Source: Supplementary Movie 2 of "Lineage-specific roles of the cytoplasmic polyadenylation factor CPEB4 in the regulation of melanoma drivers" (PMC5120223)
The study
The authors deplete CPEB4, a cytoplasmic polyadenylation factor, in human melanoma and other cells using lentiviral short hairpin RNAs, and examine proliferation, the cell cycle and the transcripts CPEB4 binds.

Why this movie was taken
To follow the cell cycle live in cultured SK-Mel-103 human melanoma cells carrying CPEB4 shRNA (sh1), for comparison with a control-shRNA movie. Cells were plated 10 days after transduction. Single panel: fluorescence over bright-field (grey). FUCCI reporters: RFP-Cdt1 (red) marks G1; GFP-Geminin (green) marks S/G2/M. Stated interval 10 min, about 19 h in total; the printed clock runs from 0.00 to 18.24 h, apparently in 0.16 h steps. 20x objective per the Methods; no scale bar.

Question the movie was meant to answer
How do the reporter colours and the behaviour of individual CPEB4-shRNA cells change, if at all, over the recording?

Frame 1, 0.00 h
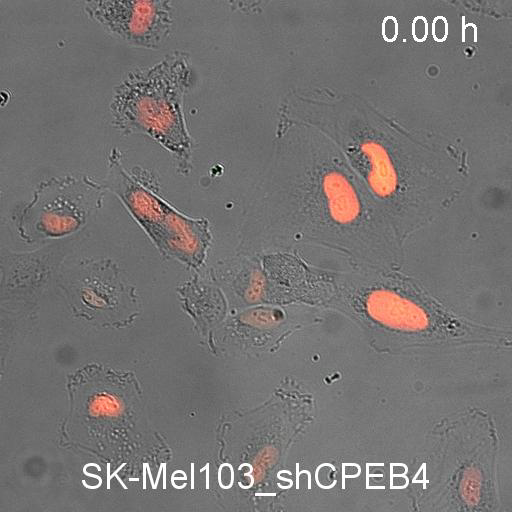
These SK-Mel-103 melanoma cells carry a two-part cell-cycle reporter driven by protein destruction. In cycling cells, APC/C removes Geminin from late mitosis through G1, while SCF-Skp2 removes Cdt1 once S phase begins, so a nucleus normally trades Cdt1 for Geminin as it commits to replication and returns to Cdt1 after dividing. CPEB4 acts upstream of such decisions: it binds elements in mRNA 3' untranslated regions and tunes poly(A) tail length and translation. The movie asks whether cells depleted of it still make these transitions.

At the start, nearly every labelled nucleus holds Cdt1 and none is clearly Geminin-only, so the population sits mostly in G1 or a G1-like arrest; one frame cannot separate the two. Cdt1 level varies widely, strongest in three large nuclei of broadly spread cells. One of these is kidney-shaped and slightly shifted in hue, which could mean a little Geminin at the G1/S boundary or simply a very strong signal. A spindle-shaped cell appears to contain two nuclei, perhaps from failed cytokinesis, though two overlapping cells are possible. A few granular cells show no clear reporter, consistent with early G1 or poor expression. No cell is rounded for mitosis. Ten days after transduction, the flat, enlarged shapes probably reflect slowed proliferation.

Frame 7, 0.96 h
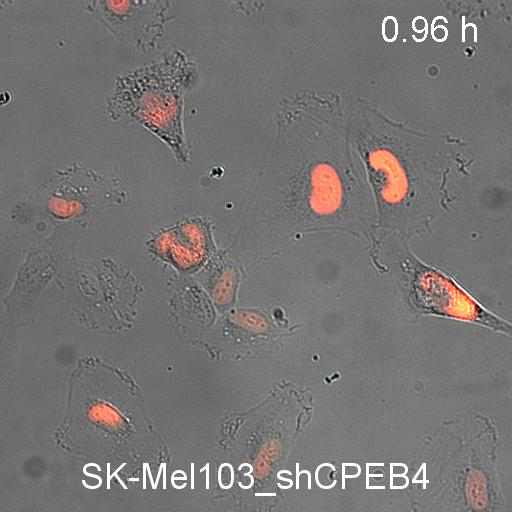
Most of these cells are changing shape and adhesion, but one weakly labelled cell also appears to be losing its Cdt1. The faint nucleus of a flat cell left of the cluster, barely above background at the start, fades by roughly half per frame and is invisible after 0.80 h. The cell spreads and its nucleus flattens meanwhile, but thinning alone should not erase the summed signal, so Cdt1 destruction at S-phase entry is the best reading; its Geminin would be too weak to see.

Within one frame interval (0.16 to 0.32 h), the spindle-shaped cell loses its long rear attachment and recoils into a compact body. Its two nuclear masses collapse together inside one outline, which favours a binucleate or lobed cell over two overlapping ones.

The large strongly Cdt1-positive cell recoils between 0.80 and 0.96 h, when its link to the reporter-negative granular cell gives way and its smooth nucleus crumples. Such speed suggests actomyosin tension released when adhesions fail. The granular cell is gone from its place, perhaps dragged onto the recoiling cell or detached. The bright, hue-shifted end of the crumpled nucleus is probably compaction, since Geminin would hardly accumulate in ten minutes. The strongly labelled nuclei keep Cdt1.

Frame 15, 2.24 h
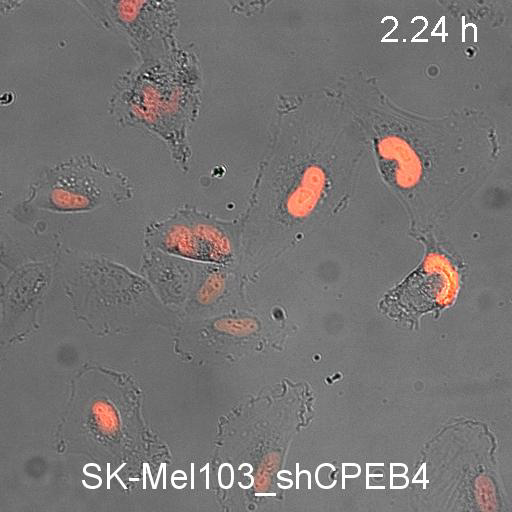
The cells keep remodelling their adhesions and nuclei: the visibly labelled nuclei still hold Cdt1, none becomes Geminin-positive and no cell rounds for mitosis. The flat cell whose faint Cdt1 disappeared stays spread and unlabelled, as a weak expressor past G1/S would.

The recoiled, strongly Cdt1-positive cell goes through a second release. From 1.12 to 1.76 h its nucleus bends around a round granular body, which could be a vacuole, packed organelles or the missing granular cell engulfed. By 2.08 h that body has lost its outline within granular cytoplasm, and by 2.24 h the remaining tail has let go. The nucleus then opens into a smoother crescent, while its hue-shifted end eases only a little, so compaction remains likelier than Geminin build-up without being settled.

The formerly spindle-shaped cell re-spreads, and its nuclear mass opens into two adjoining lobes, again favouring a binucleate or lobed cell. The neighbouring oval nucleus tilts and develops a waist as its cell narrows, probably from cytoskeletal forces. These cells remain motile and contractile while most of them show no cycle progress, though two hours cannot tell arrest from a slow cycle.

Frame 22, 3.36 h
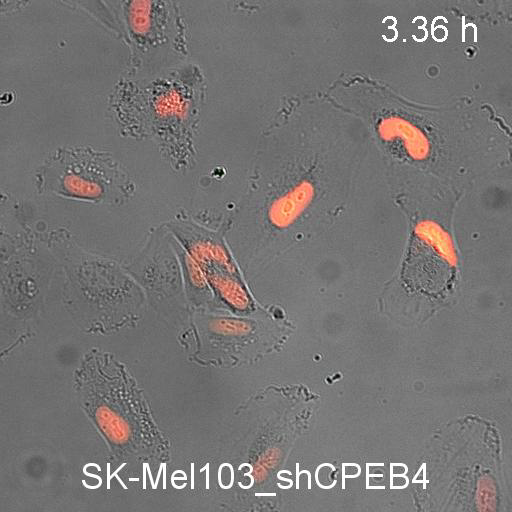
The cells crawl and rebuild their adhesions while their cycle state holds: labelled nuclei keep Cdt1, none becomes clearly Geminin-positive and no cell rounds for mitosis. The twice-recoiled cell recovers, spreading thin lamellae around a granular centre, so it is alive and contractile rather than dying. Its nucleus shortens into a cap against a rounded granular mass, probably pressed aside by packed organelles or engulfed material. Its hue shift persists unchanged during re-spreading, so bright, dense Cdt1 remains likely but a little Geminin cannot be excluded.

From 2.88 h the formerly spindle-shaped cell stretches toward its lower neighbour, and one nuclear lobe slides down the cell while the other stays behind, with a strand of nucleus still joining them at 3.20 h. This wide separation strengthens the binucleate or deeply lobed reading; it is interphase nuclear movement, not division. The waisted oval nucleus smooths, and the granular upper cell's scattered nuclear patches gather into one compact mass, showing these distortions are partly reversible.

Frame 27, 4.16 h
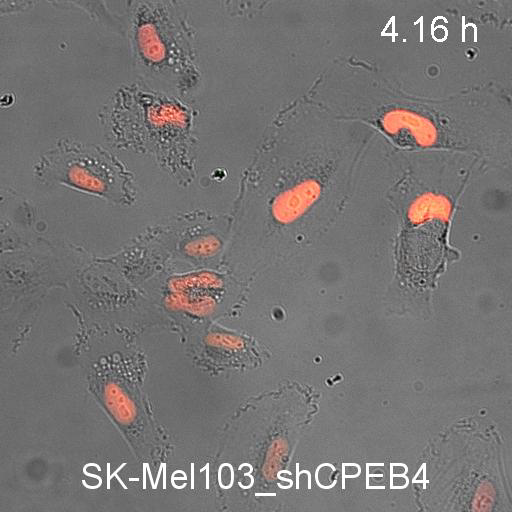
The neighbouring cells separate while staying in their Cdt1-positive state. From 3.36 to 3.68 h the smooth oval nucleus, until then beside the lobed cell, passes across it and emerges at its other end; by 4.16 h both cells have spread apart. The lobed cell draws its separated nuclear masses back together around granular cytoplasm, an upper bar facing a notched lower mass, so it looks binucleate or deeply lobed, perhaps with three lobes. With no rounding or Geminin phase seen beforehand, cells crawling over one another explain the separation better than division.

The twice-recoiled cell contracts again. Its nucleus swings from the flank of the granular mass to cap its top, suggesting continuing mechanical displacement. Below it, flat cytoplasm with a side bulge comes into view; whether this is its own lamella or a hidden neighbour is not yet clear. The kidney-shaped nucleus keeps granular cytoplasm in its notch as its cell's lower edge pulls taut. No labelled nucleus clearly gains Geminin, so cell-cycle progression remains undetected among them despite vigorous motility.

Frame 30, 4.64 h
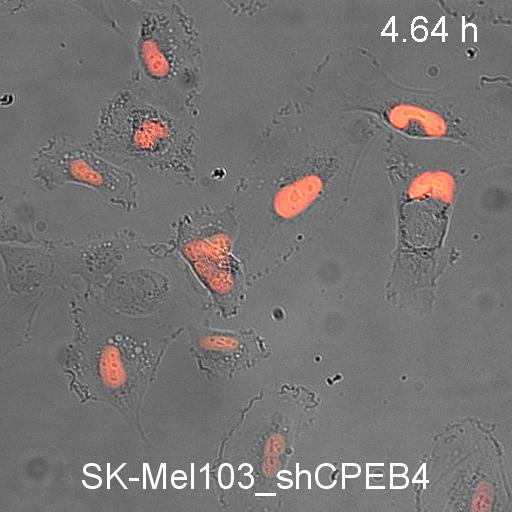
The cells keep migrating and pressing on one another while cycle state holds: every labelled nucleus keeps Cdt1, none gains clear Geminin and none rounds for mitosis.

The two-lobed cell, recently separated from its oval-nucleus neighbour, swings round by 4.48 h and piles against it by 4.64 h, so their nuclei now form one crowded triangular group. Its withdrawal leaves a flat neighbour's large, unlabelled nucleus clearly visible. This is the cell whose faint Cdt1 vanished in the first hour, so S or G2 with Geminin too weak to see is likelier than early G1.

In the twice-recoiled cell, the granular mass regains a sharp boundary from 4.32 h, indenting the capping nucleus. By 4.48 h a border divides this cell from the flat cytoplasm below, which appears to be a separate reporter-negative cell emerging from beneath it, perhaps the granular cell that disappeared at 0.96 h. The round mass may then be a large vacuole, packed organelles or another engulfed body; none is proven. The vesicle-rich cell below the cluster advances toward it, broadening its front and drawing its rear into a thin tail, as polarized crawling would.

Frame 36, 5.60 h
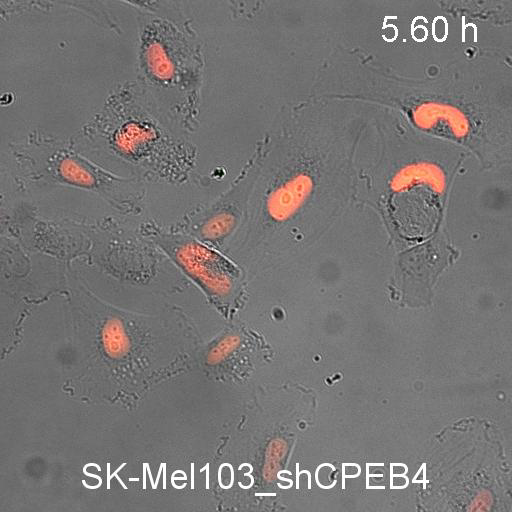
The cells keep sorting and re-spreading without leaving their Cdt1-positive state: no nucleus gains clear Geminin and none rounds for mitosis. The oval-nucleus cell slides out of the crowded group between 4.80 and 5.12 h, then spreads along the large flat cell. It leaves with one smooth nucleus, while its partner keeps two textured lobes beside granular cytoplasm, further evidence that crowding, not division, produced the triangular group.

The twice-recoiled cell widens from a narrow column by spreading a lamella sideways. Its granular body stays round and sharply bounded, and the nucleus widens into a smooth crescent over it, consistent with a persistent vacuole or engulfed cell. As the nucleus widens, its hue shift eases, which favours compaction over Geminin as its source. The reporter-negative cell below keeps its distinct border.

The vesicle-rich cell releases its thin tail by 4.80 h; its nucleus shifts toward the cluster as its margins broaden into a fan, so adhesion turnover remains active.

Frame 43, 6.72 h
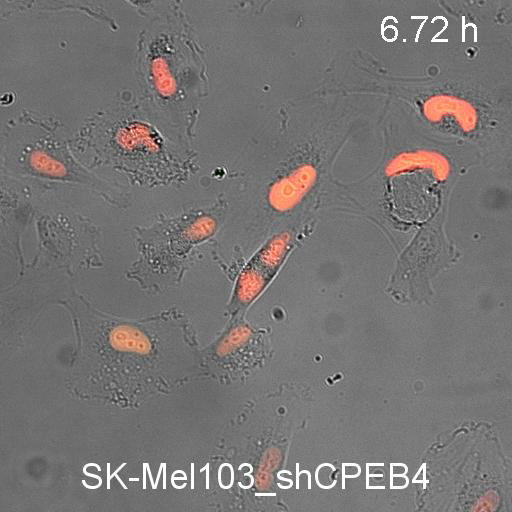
One strongly labelled CPEB4-depleted cell now appears to be entering S phase, the first clear gain of Geminin in the movie. In the broad, vesicle-rich cell, the nucleus turns as its reporter hue shifts steadily from 6.08 h to clear Cdt1–Geminin overlap by 6.72 h. The nucleus stays smooth with visible nucleoli, so Geminin build-up after APC/C inactivation, with Cdt1 still present, explains this better than compaction. Thus not every cell here is firmly arrested, though replication itself is not seen.

The unlabelled flat cell that lost its faint Cdt1 in the first hour now probably divides. It pulls into a sharp-edged sphere from 6.08 to 6.40 h, and by 6.56 h two bodies lie in its place, one spreading and one still rounded against the oval-nucleus cell. That is about six hours after its Cdt1 loss, a plausible S–G2–M passage with both reporters too weak to see.

The two-lobed cell pivots through a triangular shape at 6.08 h, then stretches into a spindle. By 6.40 h its two textured Cdt1-positive masses sit apart with granular cytoplasm between them. No mitotic rounding precedes this, so a binucleate cell becomes the stronger reading. The crescent nucleus flattens further over its persistent round body.

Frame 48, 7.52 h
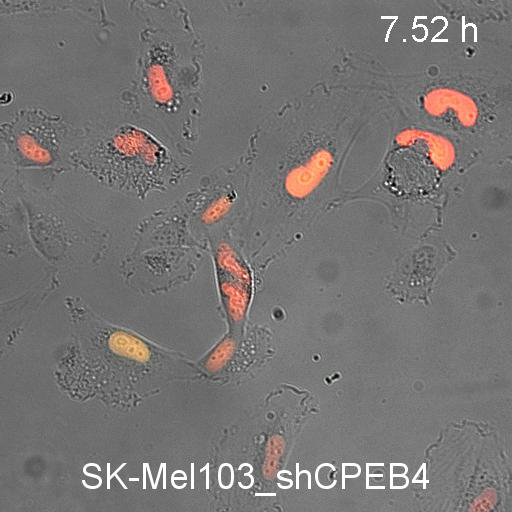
The vesicle-rich cell continues toward S phase: its Geminin signal gains on Cdt1 in every frame, and by 7.52 h the two overlap more evenly in a smooth nucleus with clear nucleoli. This fits sustained APC/C inactivation; part of the shift could be Cdt1 loss, but Cdt1 is not yet cleared, so full S-phase entry remains unproven. The other labelled nuclei stay Cdt1-dominated, and none rounds for mitosis, so this progression is not synchronous.

The reporter-negative cell below the crescent nucleus draws its link into a taut junction by 7.04 h and detaches by 7.20 h, confirming it as a separate neighbour. The crescent nucleus slips to one flank of the persistent round body.

The two presumed daughters of the rounded unlabelled cell flatten side by side. By 7.36 h each has its own nuclear region, and by 7.52 h a border runs between them, which supports division over a single cell's transient rounding. Their oval-nucleus neighbour crawls away from them. The two-lobed cell swings upright, its nuclear masses squeezing together and then reopening around a granular band without dividing.

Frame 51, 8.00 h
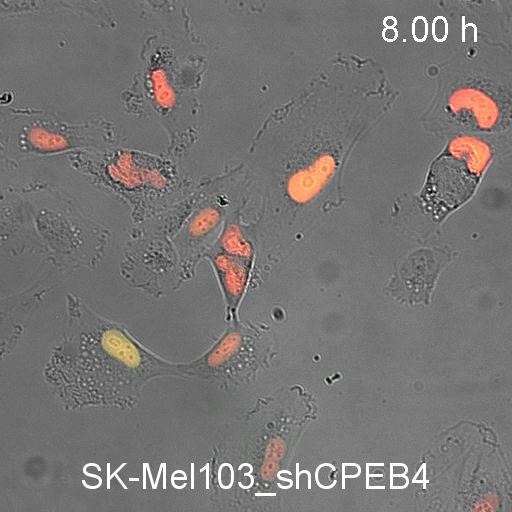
The vesicle-rich cell keeps moving toward S phase: Geminin continues to gain on Cdt1 through 8.00 h in a smooth nucleus with clear nucleoli, as expected if APC/C stays off. Cdt1 is still not cleared. The huge flat cell now starts the same shift: its Geminin signal has risen by about half since 6.72 h while Cdt1 stays very strong, in a nucleus that is not compacting. The other labelled nuclei stay Cdt1-dominated and none rounds for mitosis.

The crescent-nucleus cell contracts again. By 7.68 h it has pulled in its spread margin, leaving a strand toward the large neighbour, and its nucleus has crumpled into a cap. The strand thins, then lets go by 8.00 h; the cell recoils away from it and the nucleus reopens into a crescent. Its hue shift flares with the crumpling and eases as it reopens, which again favours compaction over Geminin synthesis. The granular body lengthens with the cell, so it is deformable, though still either a vacuole, packed organelles or an engulfed cell.

The two-lobed cell shortens, pressing its nuclear masses together across a sharp boundary, while its link to the cell below narrows to a thread. The oval-nucleus cell spreads away.

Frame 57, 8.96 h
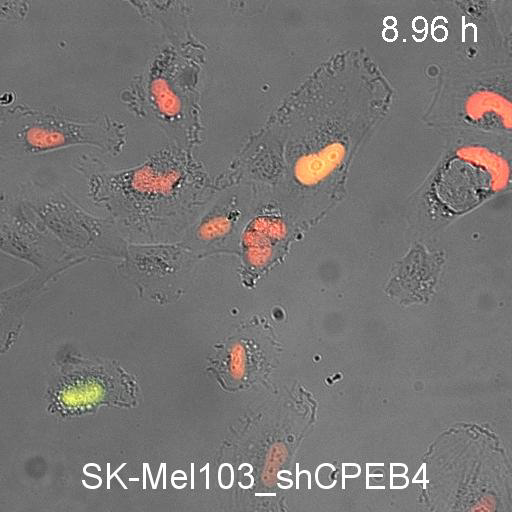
The vesicle-rich cell has now crossed to a Geminin-dominated state, strong evidence that a CPEB4-depleted cell is entering S phase. Its Cdt1 contribution keeps falling while Geminin rises, as expected when APC/C stays off and SCF-Skp2 begins clearing Cdt1. Its bridge to the neighbour thins and parts between 8.32 and 8.48 h; the cell then draws in, and its remaining tail is gone by 8.96 h. The nucleus turns, shortens and loses its clear nucleoli by 8.80 h, so some of the late brightening is probably compaction, but compaction alone would not explain the steady reporter exchange. The cell stays attached and unrounded, so this is not visible mitosis.

The huge flat cell keeps gaining Geminin at constant strong Cdt1, reaching about twice its 6.72 h signal, so a second cell is probably approaching S phase. The two-lobed cell loses its lower link by 8.16 h and recoils, revealing three or more nuclear lobes; "binucleate" may therefore understate a multilobed or multinucleate state. The crescent-nucleus cell re-spreads, its nucleus lengthening around the granular body, which regains a sharp, round boundary. The remaining labelled nuclei show no comparable Geminin gain.

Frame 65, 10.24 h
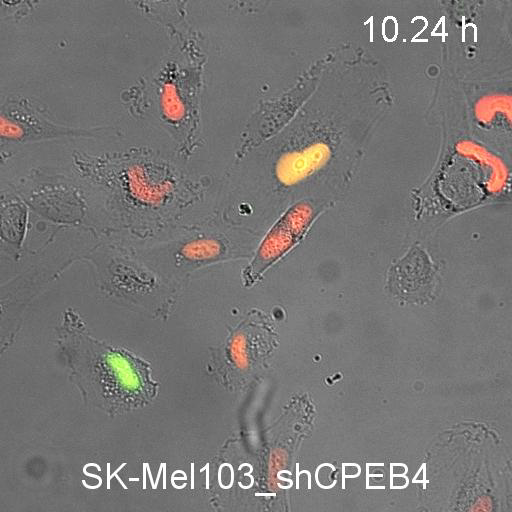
The vesicle-rich cell is well into its Cdt1-to-Geminin exchange: Geminin dominates more strongly in each frame, but Cdt1 is still about half its starting level at 10.24 h, in an attached, unrounded body. This fits SCF-Skp2 gradually clearing Cdt1 once replication begins, so S phase is now the best reading, roughly three and a half hours after clear overlap. Its knockdown level is unknown, so it could be a cell that kept some CPEB4.

The huge flat cell also shows clear Cdt1–Geminin overlap now, shifting further toward Geminin in a smooth nucleus with clear nucleoli. It is a second, slower progression, though strong Cdt1 complicates the ratio.

Between 9.60 and 9.76 h the compact, multilobed cell elongates into a spindle, and its lobes resolve into two smooth oval nuclei across a granular band. That favours two nuclei, though deep lobing remains possible. The textured nucleus to its left bends into a crescent around granular cytoplasm. These and the remaining labelled nuclei stay Cdt1-dominated. In both small oval-nucleus cells Cdt1 has roughly doubled since the start, as expected of cells lingering in G1.

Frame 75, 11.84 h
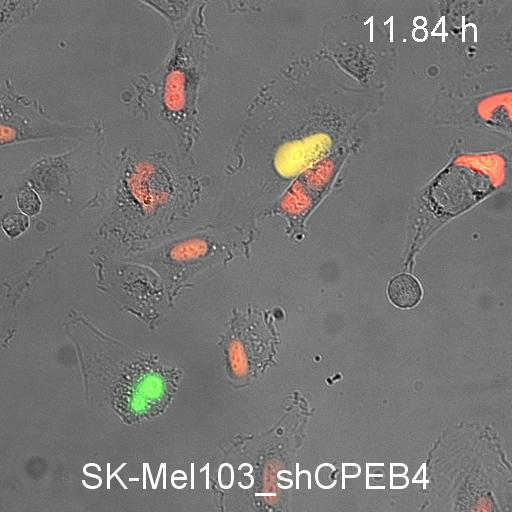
Unlabelled cells again enter mitosis. The small reporter-negative cell beside the crescent-nucleus cell pulls in its margins and, between 11.52 and 11.84 h, becomes a smooth sphere, probably mitotic rounding, though simple detachment is possible. At the left edge another reporter-negative cell is already a sphere by 11.52 h and is replaced by two smaller, touching round cells at 11.84 h, daughters just after cytokinesis. A mitotic cell expressing FUCCI should carry Geminin until late mitosis, so these cells lack the reporter or hold too little to see. Their CPEB4 level is unknown.

The huge flat cell's nucleus shifts further toward Geminin, supporting slow G1/S progression with Cdt1 still present. The vesicle-rich cell has almost finished clearing Cdt1, leaving a nearly Geminin-only nucleus. That nucleus develops a waist from about 11.36 h and looks bilobed at 11.84 h, but its cell stays spread, so this is nuclear deformation, not division.

The binucleate cell's rear recoils by 11.04 h, its nuclei merge visually, then separate again against the flat cell's nucleus. Other labelled nuclei stay Cdt1-dominated.

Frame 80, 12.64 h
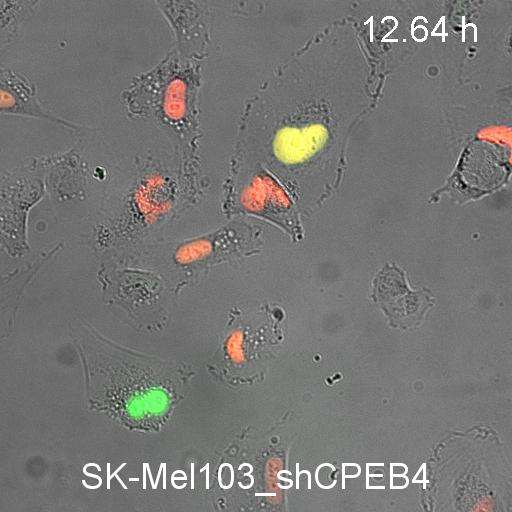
Two reporter-negative cells now appear to have finished division, so cells in this culture can complete mitosis. The sphere below the crescent-nucleus cell becomes two touching bodies by 12.00 h. These flatten within one more frame and by 12.64 h lie as two small lobes meeting at a cleft, as daughters re-spreading after cytokinesis would. That makes simple detachment unlikely. The touching pair at the left edge also flattens by 12.16 h. Neither pair shows reporter, so the FUCCI readout misses these divisions, and their CPEB4 level remains unknown.

One daughter stays tethered to the crescent-nucleus cell until the link parts by 12.16 h. The larger cell then recoils around its round granular body, consistent with release of actomyosin tension.

The huge flat cell continues slowly toward Geminin dominance as its nucleus indents, with Cdt1 still present. The Geminin-only nucleus keeps its waist in a spread cell, so it remains interphase. The binucleate cell's nuclei press together again, still Cdt1-dominated.

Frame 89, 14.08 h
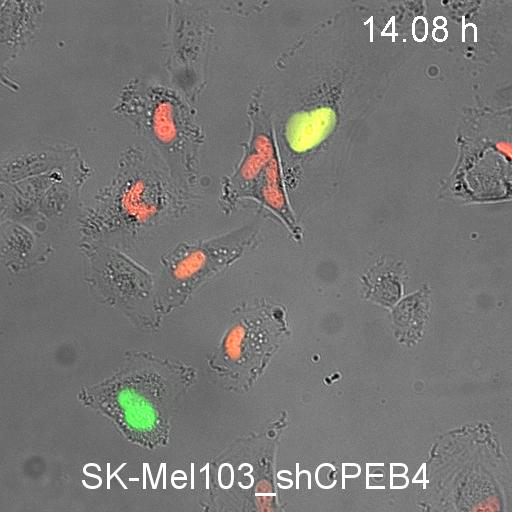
A third unlabelled cell in this stretch of the movie divides. At the left, the neighbour of the earlier daughter pair rounds into a sphere by 12.80 h, remains round at 13.12 h, splits into two smaller touching spheres at 13.28 h and re-spreads as two cells from 13.44 h. Rounding, cytokinesis and flattening take under an hour, so the mitotic machinery of these cells works, whatever their CPEB4 level. The other daughter pair, near the crescent-nucleus cell, spreads apart, joined only by a narrow contact.

The huge flat cell keeps trading Cdt1 for Geminin, now clearly Geminin-weighted, while its nucleus loses its notch and its ruffled margin thins out and spreads. That fits slow G1/S progression, with Cdt1 clearance still incomplete. The Geminin-only nucleus, by contrast, largely loses its waist from 13.60 h and lengthens as its cell draws in a corner, confirming reversible deformation in interphase.

As the "binucleate" cell stretches along the flat cell, its nuclear mass unfolds into at least three Cdt1-positive lobes, two ovals beside a long, constricted one. Since they show under stretching, compression alone does not make them; the cell is probably multinucleate or deeply multilobed, perhaps after failed division.

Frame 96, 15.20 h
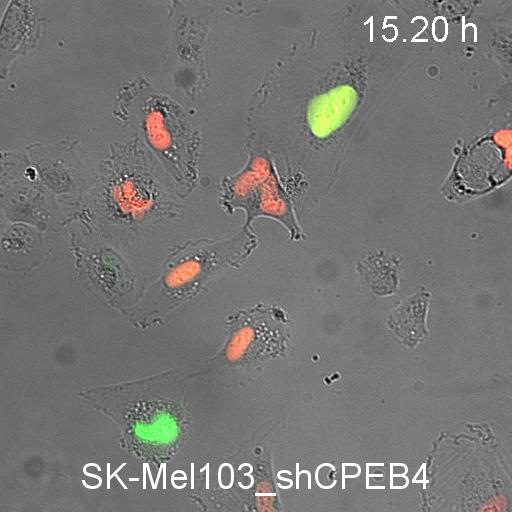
The huge flat cell moves closer to completing its G1/S exchange: its nucleus becomes steadily more Geminin-weighted, still with residual Cdt1, which fits APC/C staying off while Cdt1 clearance lags. It keeps clear nucleoli and shifts away from the multilobed cell, so progression and migration proceed together.

The Geminin-only cell polarizes. Its nucleus compacts by 14.40 h and then bends as vesicles gather around it, while from 14.72 h a broad, thin lamella reaches toward its Cdt1-positive neighbour. It shows no mitotic rounding, so it probably remains in S/G2.

The multilobed cell pulls in its upper tail by 14.72 h, and its lobes fold into an inverted V under taut, concave edges, consistent with contractility between fixed adhesions. The crescent-nucleus cell recoils around its round body. The reporter-negative daughters near it draw apart by 15.20 h, so they move as two separate cells, about three hours after cytokinesis.

A faint Geminin-like tint in one supposedly reporter-negative cell, beside the vesiculated oval-nucleus cell, may mean weak reporter expression.

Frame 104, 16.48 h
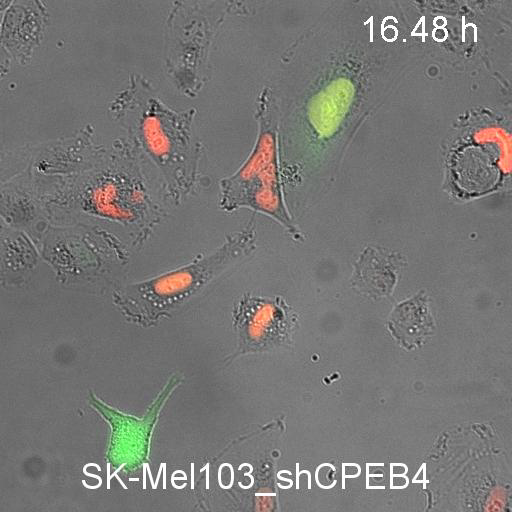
The Geminin-only cell is probably entering mitosis, the first clearly reporter-positive cell here to do so. Geminin begins seeping into the cytoplasm by 15.84 h and fills it more by 16.00 h while a nucleus is still distinct; by 16.16 h the nuclear boundary is gone and the body has contracted, leaving two arms on old adhesions. This fits nuclear envelope breakdown with incomplete rounding, about nine and a half hours after clear Cdt1–Geminin overlap. Persistent Geminin implies APC/C has not yet cleared it, but chromosomes are not resolved and a stressed, collapsing cell remains possible. Its link to the vesiculated neighbour thins and parts.

The huge flat cell loses nuclear Geminin into the cytoplasm twice. A small leak at 16.16 h, mostly from one pointed end, is recovered by 16.32 h; a larger one at 16.48 h takes roughly a quarter of the nuclear signal. The nucleus keeps its outline and most of its Cdt1 throughout. Local envelope rupture seems likelier than mitosis, since the cell stays flat and the first leak reverses within one frame. The hue reversal therefore reflects leakage, not return to G1.

The multilobed cell extends upward again, still Cdt1-positive. The daughters born near 12 h show a first trace of nuclear Cdt1 at 16.48 h.

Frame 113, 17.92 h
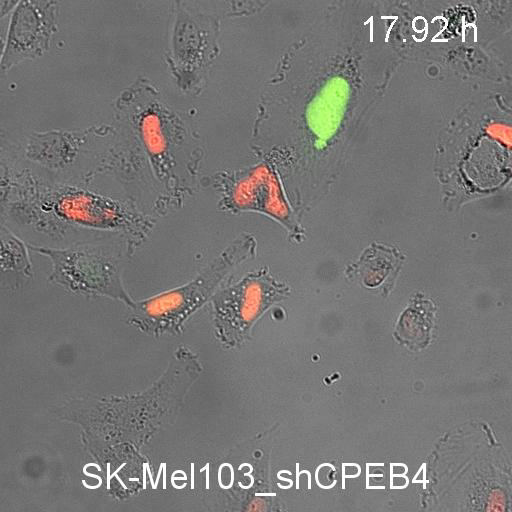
The Geminin-only cell divides, the first strongly reporter-positive division here, so at least one cell in this culture completes S/G2/M. It rounds with two arms by 16.96 h; between 17.12 and 17.28 h Geminin disappears and constrictions separate its upper part from smaller bodies below. APC/C activation at anaphase best explains the loss: re-spreading by 17.92 h argues against the lethal collapse I left open. The daughters look unequal, perhaps because the arms' old adhesions stay with one. Neither shows Cdt1 yet, as expected in earliest G1.

The huge flat cell keeps leaking Geminin into its cytoplasm until about 17.28 h; then the cytoplasm clears and the nucleus regains its earlier level by 17.76 h, with a small bleb at the leak site. This supports local envelope rupture followed by resealing and re-import.

The small daughters born near 12 h carry faint but growing nuclear Cdt1, so they are weak expressors accumulating it in G1, about five hours after division, though Geminin was never seen before they divided.

